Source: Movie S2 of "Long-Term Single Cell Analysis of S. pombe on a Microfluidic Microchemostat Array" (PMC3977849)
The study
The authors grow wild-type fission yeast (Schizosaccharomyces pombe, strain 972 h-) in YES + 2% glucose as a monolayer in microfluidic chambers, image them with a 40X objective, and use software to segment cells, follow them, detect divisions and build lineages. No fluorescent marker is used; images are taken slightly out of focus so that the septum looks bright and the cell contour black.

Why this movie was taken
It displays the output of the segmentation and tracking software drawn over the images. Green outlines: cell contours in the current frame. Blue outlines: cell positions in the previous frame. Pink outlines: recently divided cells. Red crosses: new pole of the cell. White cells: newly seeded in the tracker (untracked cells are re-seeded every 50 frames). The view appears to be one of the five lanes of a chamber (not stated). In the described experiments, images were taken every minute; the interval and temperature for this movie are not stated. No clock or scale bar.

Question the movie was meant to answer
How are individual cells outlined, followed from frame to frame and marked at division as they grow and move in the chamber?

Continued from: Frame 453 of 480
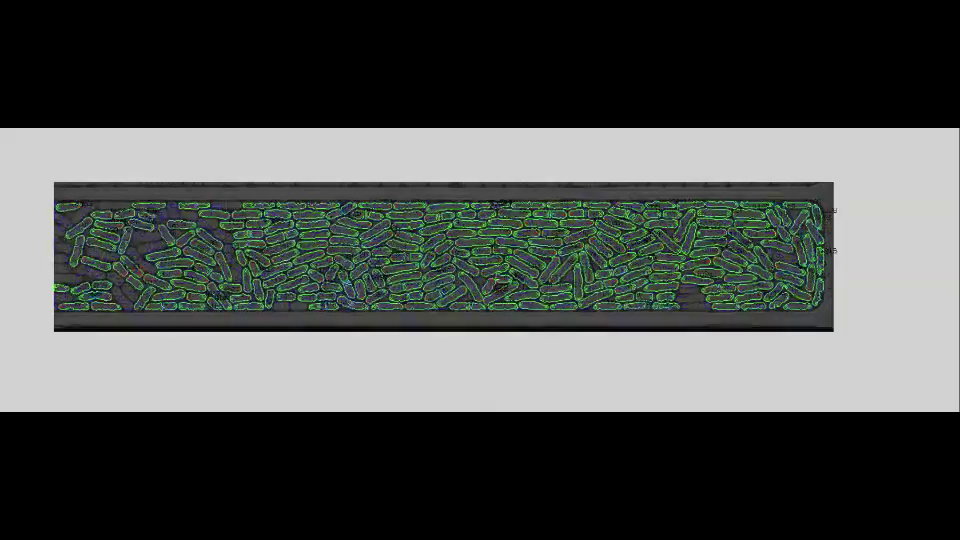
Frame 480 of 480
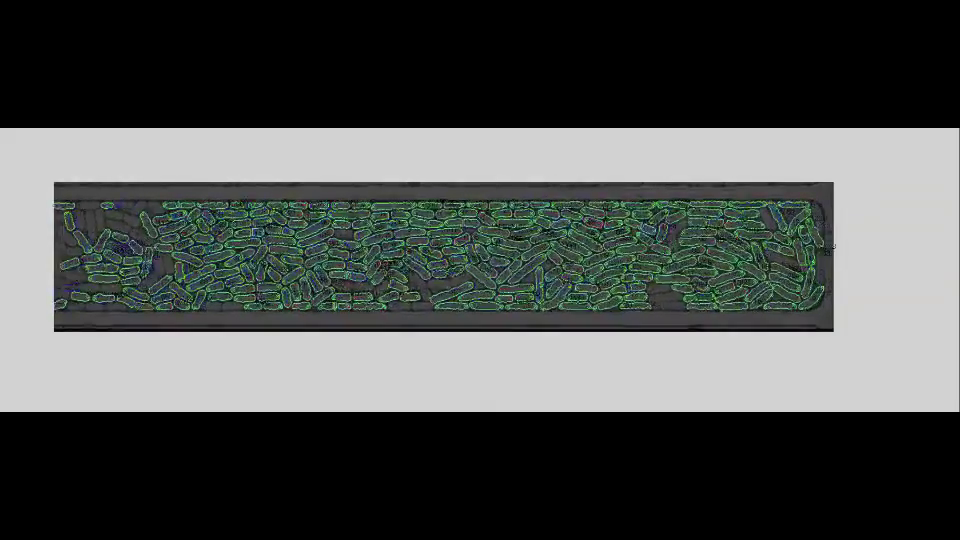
Cell elongation keeps the colony flowing outward to the end of the movie, stretching it by about 13% in 27 frames. A stack of lengthwise rods near the outer edge of the view travels about two cell lengths as a block, with a crosswise neighbour behind it, while rods at the rounded end barely move. Only one of the regular steps, at 473, falls here, so this interval looks slow where the last looked fast. Averaged over the whole movie the colony doubles about every 134 frames, or 2.2 hours at the unconfirmed one-minute interval. At that rate the lane stretches about twelvefold in 480 frames, so nearly every cell in view at the end probably descends from the innermost twelfth or so of the starting lane.

Cycling continues: three separate sites are marked as recently divided at 462, one beside a side wall, and others follow until at least 475. In the stack near the outer edge, a long rod shows a partition at 462 and is outlined as two short end-to-end segments by 463, probably after septation.

Contours thin out again near the outer edge, mid-lane and in the closed-end corners, but packed rods remain faintly visible there. Growth and division are thus sustained throughout, while many lineages are interrupted by tracking loss or by leaving the view.

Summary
Wild-type fission yeast elongate at their tips, stop near double their birth length, septate and split. In a full lane with one closed end, each cell's growth pushes its neighbours, so displacement accumulates away from that end. From frame 1 the rods are packed and differ in length, as in an asynchronous population. They then flow outward continuously, while rods at the rounded end barely shift. The lane's opening itself is not shown; cells leave at the edge of the view. The colony stretches by about 0.5% per frame, doubling about every 134 frames with no lasting slowdown: 2.2 hours if images were one minute apart. The companion movie, timed at 45 seconds per frame, gives 2.1 hours by the same measure. Superimposed are single-frame steps of about 2.5%, every 20-21 frames from 16 to 473, each followed by slower frames that largely repay it. Cells from deeper inside replace those carried out; one untracked group reaches the outer edge by 203 and has nearly left by 232. Division marks recur at all depths to the end. Packed rods remain visible in most blank patches, so these reflect lost tracking rather than death. The lane stays crowded as growth is balanced by outflow.

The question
The movie answers this partly. Most cells get individual current contours, and displaced previous outlines show the frame-to-frame movement used for linking. Recently divided cells are marked at scattered sites, for example at frames 242, 376 and 462; at 462-463 a long rod becomes two short segments. Near the outer edge, tracking often fails in patches at the steps (16, 58, 245, 307, 349, 452), when cells jump by up to most of a cell length in one frame, but elsewhere it also fails where rods move slowly. Deeper contours return about every 50 frames (102, 151, 202, 251, 302, 351, 401, 451), matching re-seeding, which does not restore earlier ancestry. New-pole crosses and parent-daughter links cannot be followed reliably here, so lineage accuracy remains untested.

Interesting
First, outward displacement is nearly proportional to distance from the closed end, rows beside the walls advance as fast as mid-lane rows, and division marks reach the closed end. Growth is therefore probably close to uniform despite crowding, and the colony slides as a plug with little wall drag. Because the lane stretches about twelvefold, nearly all final cells probably descend from the innermost twelfth or so of the starting lane, so long lineages can be followed only from there. Confidence is fairly high for uniform stretch; measuring single-cell elongation and cycle time against depth would test whether pressure or nutrients matter.

Second, the steps are too regular for chance jamming. They could be a few images' worth of growth appearing at once through uneven image timing or playback, or a periodic chamber disturbance that lets the compressed colony expand before growth repacks it. Tracking losses at the steps suggest that the software met them too, and division marks are no more frequent there, which argues weakly against a long time gap. The companion movie has a weaker cycle of its own, every 15 frames. Confidence in any one cause is low. Time-stamped images with tracer beads, at changed pump or valve schedules, would separate them.

Third, rods stay lengthwise beside the side walls, while interior orientations vary and are carried outward: aligned rows near the outer edge at 336-346 give way to oblique and crosswise rods by 366-376. Walls may template alignment, and outer order may be inherited from upstream. Confidence is moderate for transport, lower for templating. Orientation maps in lanes of different widths, or with shorter or longer cell-size mutants, would test it.

